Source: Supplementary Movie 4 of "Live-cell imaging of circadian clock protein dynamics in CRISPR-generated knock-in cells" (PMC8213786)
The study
The authors use CRISPR to insert fluorescent tags into the genes of two circadian clock proteins, PER2 and CRY1, in human cell lines, so that the proteins are made from their own loci and can be followed in single living cells.

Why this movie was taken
It is part of the basic description of the single knock-in cells. U-2 OS cells (human osteosarcoma line) carry PER2 fused at its C-terminus to the red fluorescent protein mScarlet-I, so red reports PER2 protein. Cellular autofluorescence can also appear in this channel. The clocks of the cells were synchronised with dexamethasone for 30 min, then washed. The movie is a single red-channel panel following one cell's nucleus, by widefield fluorescence, one frame per hour. The printed clock gives hours after synchronisation, from 2 h to 72 h. No scale bar is visible in the first and last frames, and the pixel size is not stated.

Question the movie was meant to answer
Where is PER2 signal seen in a single cell, and does its level change over three days, and if so how?

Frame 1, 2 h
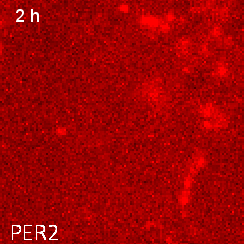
This human osteosarcoma cell carries a circadian clock built on delayed negative feedback. From other work, CLOCK and BMAL1 drive transcription of the PER and CRY genes. PER2 protein then builds up over hours, binds CRY and casein kinase 1, and enters the nucleus to repress CLOCK-BMAL1. Phosphorylation marks PER2 for ubiquitination and proteasomal destruction, which lifts the repression so that a new cycle of about a day can start. Dexamethasone acts through the glucocorticoid receptor, which induces PER genes directly and so sets the cells to a common phase. Because mScarlet-I is fused to PER2 at its own locus, the signal follows natural protein abundance, though the fluorophore must mature before new PER2 becomes visible. Three days of hourly imaging can test for repeated rises and falls, and for where PER2 resides.

At 2 h the cell holds little detectable PER2: no nucleus stands out from the dim, noisy background. The compact patches and one elongated streak, mostly to one side, are probably autofluorescent cytoplasmic material such as lysosomes, although one channel cannot exclude some PER2 there. Low signal fits an early phase in which any induced transcript has not yet yielded much mature tagged protein, but a single time point cannot establish the phase.

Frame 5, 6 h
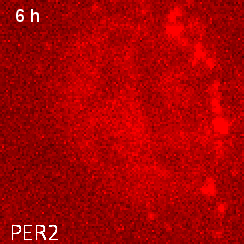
The cell has begun to accumulate PER2, and the protein is gathering in the nucleus. No nucleus can be told apart at 2 to 3 h; a trace of haze appears at 4 h, is clearer at 5 h, and by 6 h forms a broad oval well above the darker surroundings in the same frame. Darker patches inside it may be nucleoli that exclude PER2, though the signal is still noisy. The hours of delay probably reflect transcription, translation and nuclear import with partners such as CRY. mScarlet-I matures with a half-time of about 36 min in other work (PMC7001971), so maturation alone would not explain the lag. Whether this rise is the direct dexamethasone response or the clock's own drive cannot be separated here.

The bright bodies change position and grouping every hour and now line one flank of the nucleus, without the steady rise seen inside it. That supports the earlier reading of mobile, autofluorescent cytoplasmic organelles, probably lysosomes, rather than PER2.

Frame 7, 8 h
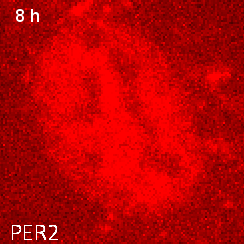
PER2 is now accumulating quickly in the nucleus, so synthesis and import must be outrunning its destruction. The nuclear signal strengthens at 7 h and again, more steeply, by 8 h, when the whole oval stands out from a cytoplasm that stays dim. No cytoplasmic pool visibly builds up first and then empties, which suggests that new PER2 is imported soon after it is made, probably in complex with CRY, although a faint pool could be lost in the noise. In other work, nuclear PER-CRY complexes carry casein kinase 1 to CLOCK-BMAL1 and help remove it from DNA, so repression may be building here, but this movie does not report it.

Several dark areas recur at 7 and 8 h and sharpen as PER2 rises around them, which strengthens the nucleolar reading; the long, narrow one could instead be a nuclear fold. The cytoplasmic bodies become fewer and fainter while PER2 climbs, further evidence that they are a separate signal.

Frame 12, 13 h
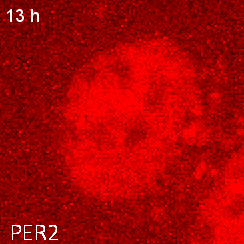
PER2 kept accumulating in the nucleus through 9 and 10 h and stayed high at 11 h, although display saturation hides the exact peak. The cell then very probably divided. At 12 h the oval nucleus has given way to a smooth, soft-edged mass without dark patches, with a second bright body beside it. By 13 h a smaller nucleus with a few new dark patches sits near this likely sister. Nucleoli disassemble in mitosis and reform in daughters, so this sequence supports the nucleolar reading. Chromosomes are unlabelled, so the exact stage is unseen.

The weaker PER2 signal at 13 h should not yet be read as the clock's falling phase. Division shares the protein between daughters, and some PER2 released at nuclear envelope breakdown may still await re-import or have been degraded. Widefield also exaggerates brightness in a rounded, thick cell, so respreading alone would dim it.

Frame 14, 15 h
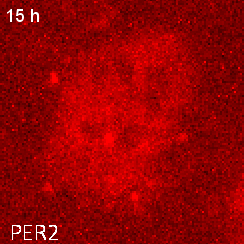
PER2 is now being lost from the nucleus faster than it is replaced, the first good evidence of a falling phase beyond the effect of division. The nuclear signal weakens at 14 h and more clearly by 15 h, while the nucleus spreads only modestly, so flattening alone probably cannot explain the loss. The nucleus does not refill, as it would if much PER2 were awaiting re-import, and no cytoplasmic pool brightens, so export without destruction is unlikely. The likely sister also dims as it moves away. In other work, casein kinase 1 phosphorylation lets β-TrCP mark PER2 for the proteasome while repression reduces new synthesis; that pairing probably acts here. Softer edges at 15 h could mean some focus drift.

The compact body over the nucleus at 15 h is probably an autofluorescent organelle lying above or below it, which widefield cannot separate from a nuclear focus. The persisting dark patches still fit reformed nucleoli.

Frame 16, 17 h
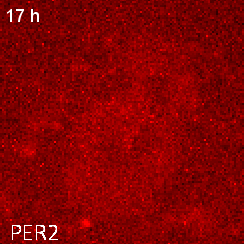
PER2 keeps disappearing from the nucleus, and by 17 h the cell holds only a faint remnant. The larger absolute drop comes between 15 and 16 h and a smaller one follows, leaving a nuclear haze only modestly above its surroundings. In both hours the nucleus loses about a quarter of what it held, a halving roughly every 2 to 3 h, as expected when a shrinking pool is destroyed with little resupply. In mouse clock neurons with protein synthesis blocked, PER2 has a half-life of about 2 h (PMC12218236), so this cell is probably making very little new PER2; the figure here is approximate because display scaling is unknown. No cytoplasmic pool grows in exchange, so proteasomal degradation remains likelier than export. A body nearby stays compact at 17 h, so defocus alone is a poor explanation; photobleaching remains possible until the nucleus refills. As PER2 runs out, repression of CLOCK-BMAL1 should eventually lift, but in other work CRY1 outlasts PER2 and can hold it on.

The compact body seen over the nucleus at 15 h probably shifts toward one end by 16 h and has left by 17 h, which favours a mobile organelle over a nuclear PER2 focus. The dark nucleolar patches fade as the PER2 around them is lost.

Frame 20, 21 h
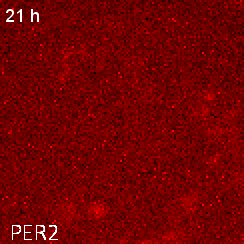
The cell has reached a PER2 trough: destruction has cleared almost the whole nuclear pool, and synthesis is not yet visibly replacing it. A very faint haze lingers at 18 h, thins to a broad trace with no clear outline at 19 to 20 h, and by 21 h no nucleus can be told from background, much as at 2 to 3 h. Since mScarlet-I is itself a stable protein, its disappearance probably means that the proteasome is destroying the whole fusion. Some PER2 may persist below detection.

Small cytoplasmic bodies remain visible and keep changing position while the nuclear signal vanishes. This again separates autofluorescence from PER2 and argues against complete loss of focus, but does not rule out bleaching of mScarlet-I. At 21 h they lie around a dim, featureless central region, probably the nucleus now without detectable PER2.

From other work, lingering CRY1 can keep CLOCK-BMAL1 repressed at this stage, and new transcripts would precede visible protein by hours. Only a later refilling will show that the clock is still cycling.

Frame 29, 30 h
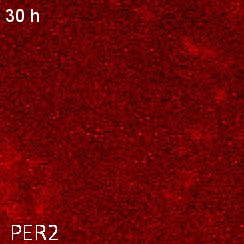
The cell stays in its PER2 trough throughout these nine hours, so any new synthesis has not yet outrun destruction enough to refill the nucleus visibly. Mobile cytoplasmic bodies, most clearly at 24 and 26 h, partly ring a dim central region that probably holds the nucleus. That region gains no oval haze or nucleolar pattern by 30 h.

From other work, repression by residual CRY1 weakens during the low-PER2 phase, CLOCK-BMAL1 regains activity, and Per2 transcript rises hours before its protein. The cell may be passing through that hidden step, but this reporter shows only the protein. PER2 first became visible at 5 to 6 h, so a cycle of about 24 h would bring a new rise near 29 to 30 h; its absence does not yet mean the clock has stopped.

The patchy haze that appears at one flank by 30 h lacks a nuclear outline. It is probably autofluorescent cytoplasm, possibly a neighbour's, although early PER2 cannot be excluded.

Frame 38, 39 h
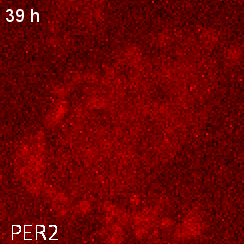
PER2 has returned to the nucleus, so this cell's clock is still cycling. A trace at 31 h and a faint haze at 32 h become an oval with dark, probably nucleolar, patches by 33 to 34 h, and this pattern remains clear through 36 to 38 h. The refilling shows that new PER2 is being made, so bleaching alone cannot explain the earlier trough. CLOCK-BMAL1 has probably regained activity, and synthesis outran destruction until about 35 to 37 h, when the nuclear signal is highest.

The rise becomes visible about 27 h after the first, but a dim signal makes onset a poor measure of period. This wave is much weaker than the first, reaching well under half of its height. The first probably included direct glucocorticoid induction of PER2; spreading of the daughter's nucleus and partial bleaching could also contribute.

By 39 h the haze is broad, its outline less distinct and its level a little lower. The nucleus also looks wider, so how much of this dimming is loss of PER2 is not yet clear. Compact bodies gather along the nuclear margin, outside the haze, supporting the reading of the flank signal at 30 h as autofluorescent cytoplasm.

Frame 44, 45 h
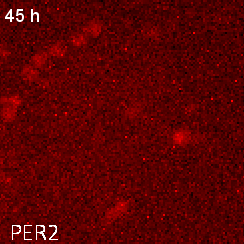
The cell has lost most of its second wave of nuclear PER2 and is entering another trough, so destruction again outruns synthesis. This answers the question left at 39 h: the nuclear haze is still visible at 40 to 41 h, thins through 42 to 43 h, and by 44 to 45 h is a last faint trace without nucleolar pattern. The decline is gradual, with the signal halving in roughly 5 h, about twice as slowly as after the first crest. Some new PER2 may still be made while the old is destroyed, or degradation may be slower this time; this reporter shows only the balance. No cytoplasmic pool fills in exchange, as expected if proteasomal degradation continues while repression limits new PER2. No division is seen this time, so the fall does not need one.

The haze reaches the same faint level about 25 h after it did in the first fall (near 44 h against 19 h), consistent with a circadian cycle, although the two declines differ in steepness, making this a rough period.

The cytoplasmic bodies rearrange along the flank and remain compact at 45 h, some forming a chain that may trace the nuclear margin. Their persistence makes focus loss an unlikely explanation and again separates autofluorescence from PER2.

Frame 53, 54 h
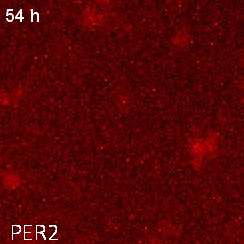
The cell loses the last of its second PER2 wave and then stays in the trough, with destruction keeping pace with any new synthesis. A trace may linger at 46 to 48 h; from about 50 to 54 h no oval haze or nucleolar pattern emerges from background, so any nuclear PER2 stays below detection. The first trough lasted about 10 h before a trace returned near 31 h. If the cycle repeats, refilling should become visible at roughly 56 to 60 h, so its absence at 54 h is no sign of a failing clock. Underneath, CLOCK-BMAL1 is probably regaining activity and Per2 transcript rising, both invisible to this reporter.

The cytoplasmic bodies regroup from hour to hour but re-form an arc along the same flank at 47 and 49 h, around the same dim centre as the chain at 45 h, so they probably follow the nuclear margin. Two or three soft, compact spots lie over or near that centre at 46 to 49 h and have gone by 51 h. They are probably organelles above or below the nucleus, which widefield cannot separate from nuclear foci. A granular band at 50 h has dispersed by 51 h, too fast and too punctate for a PER2 wave; it is probably autofluorescent organelles moving along microtubules, or a neighbour's cytoplasm.

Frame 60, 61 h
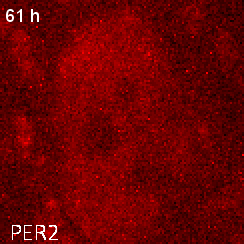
The cell is refilling its nucleus with PER2 for a third time, so synthesis has again overtaken destruction. No nucleus is detectable through 56 h. A trace of haze at 58 to 59 h becomes a broad oval by 60 h and strengthens sharply by 61 h, with dark patches, probably nucleoli, inside it. As before, no cytoplasmic pool builds up first, which favours prompt import of new protein.

The second and third waves become visible about 27 h after the one before, suggesting a period slightly longer than a day, although thresholds make this rough. Because dexamethasone was washed out days earlier, the clock's own CLOCK-BMAL1 drive probably powers this rise, restored as repression faded.

The autofluorescent bodies shift hourly and by 60 to 61 h lie mostly along one flank, outside the nuclear haze. The nucleoplasm is brighter toward one end, which may reflect nuclear thickness or focus rather than local PER2 enrichment.

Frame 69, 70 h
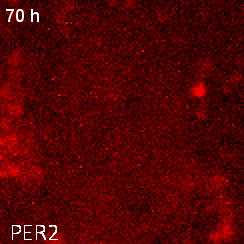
The cell fills and then begins to empty its nucleus in a third wave of PER2: synthesis leads until about 64 to 65 h, then destruction takes over. At the crest the nuclear signal is somewhat higher than in the second wave, so the clock's output is not simply shrinking from cycle to cycle, and bleaching has not steadily eroded the reporter. Three dark, probably nucleolar, areas keep their arrangement from about 63 to 68 h. The signal weakens from 66 h, is still a clear oval with those patches at 68 h, and by 70 h is a faint haze without a sharp outline. No division is seen, so the loss again does not need one. Renewed repression of CLOCK-BMAL1 together with proteasomal degradation probably drives it.

This crest follows the second, near 35 to 37 h, by about 28 h. That fits a clock running somewhat longer than a day, within the limits of a noisy signal and broad crests.

The flank signal that becomes prominent by 70 h is granular and outside the nuclear region, so it is probably autofluorescent organelles rather than exported PER2, although one channel cannot prove this. A compact body remains distinct, making focus loss an unlikely explanation. The uneven nuclear brightness at 61 h has changed pattern by 62 and 64 h, arguing against a fixed PER2-rich domain.

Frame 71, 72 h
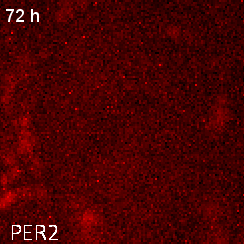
The cell ends the movie late in the fall of its third PER2 wave, with destruction still outrunning synthesis. Through 71 and 72 h a faint haze, without nucleolar pattern or sharp edge, still lies over the nuclear region and dims each hour. It is about as strong as the last trace at 45 h and remains above the empty nucleus of 50 to 54 h, so the trough has probably not quite been reached, although scattered light from the flank could add to it. The cytoplasmic bodies look softer at 72 h, perhaps from slight defocus, but a body was still compact at 71 h when the nuclear signal was already low, so focus does not explain the loss. The granular flank signal breaks into thinner, scattered patches while the central haze fades, as expected of autofluorescent organelles moving about rather than PER2 re-entering the nucleus.

Over three days, this cell made three waves of predominantly nuclear PER2, spaced by slightly more than a day. Recurrence long after dexamethasone washout supports a self-sustained feedback clock, with CLOCK-BMAL1 drive probably alternating with repression and proteasomal clearance. The first wave was far the strongest, which could reflect direct glucocorticoid induction, division or bleaching, but the third was no weaker than the second, so this cell shows no steady damping.

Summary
The cell runs a delayed negative feedback loop. From other work, CLOCK-BMAL1 drives PER and CRY transcription, PER-CRY complexes enter the nucleus and repress it, and the proteasome destroys PER2 so the cycle can restart. This movie reports only the PER2 step. At 2 h no nucleus was detectable. PER2 appeared in the nucleus at 4 to 6 h, was high by 10 to 11 h, and persisted through a very probable division near 12 h. It then halved roughly every 2 to 3 h and was undetectable by 21 h. A weaker second wave appeared at 31 to 32 h, was highest at 35 to 37 h, fell more slowly, and left only a trace at 45 h. A third appeared at 58 to 59 h, was highest at 64 to 65 h, somewhat above the second, and had dimmed to a faint haze by 70 to 72 h. Synthesis probably outran destruction during each rise, and the reverse during each fall. Mobile cytoplasmic bodies, probably autofluorescent organelles, did not follow these waves.

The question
The detectable PER2 is predominantly nuclear, and its level changes repeatedly: three rises and falls in three days. Visible onsets lie about 27 h apart, the later two crests about 28 h apart, and the first two falls about 25 h apart, consistent with a circadian rhythm slightly longer than a day. The nucleus is clearly filled at 8 to 11, 13 to 15, 33 to 41 and 60 to 68 h, undetectable at 2 to 3, 21 to 30 and about 50 to 57 h, and nearly but not fully emptied at 72 h. The movie answers clearly that PER2 is nuclear and recurs, but only partly gives period and amplitude, because noise, first-crest saturation and division limit measurement. A faint cytoplasmic PER2 pool cannot be excluded; in mouse clock neurons about a quarter of PER2 is cytoplasmic (PMC12218236).

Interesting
1. The cell very probably divided near its first PER2 crest, and the smaller nucleus beside a likely sister at 13 h still held PER2. Daughters may inherit clock phase, or the two cycles may be coupled. In mouse fibroblasts, division mainly shifts the clock rather than the clock gating division (PMC4299496). Division is likely here; any coupling is only a guess from one event. Tracking many sister pairs with a chromatin marker would test it.

2. Dark patches recurred inside the nucleus in all three waves and reappeared after division, so nucleoli probably exclude PER2. Similar patches appear in the study's CRY1-mScarlet-I movie, so the exclusion is not special to PER2. This is fairly sure for the pattern, less so for its identity. Co-imaging a nucleolar marker such as fibrillarin would test it.

3. The first wave was much stronger than the next two, yet the third was somewhat stronger than the second. That argues against steady bleaching or damping as the whole cause. In the study's PER2-mClover3 movie the first wave was also the strongest although no division was visible around it, so division alone is unlikely to explain it, and direct glucocorticoid induction becomes more plausible. The cause remains uncertain. Comparing dividing and non-dividing cells, other synchronising cues and reduced illumination would separate these.

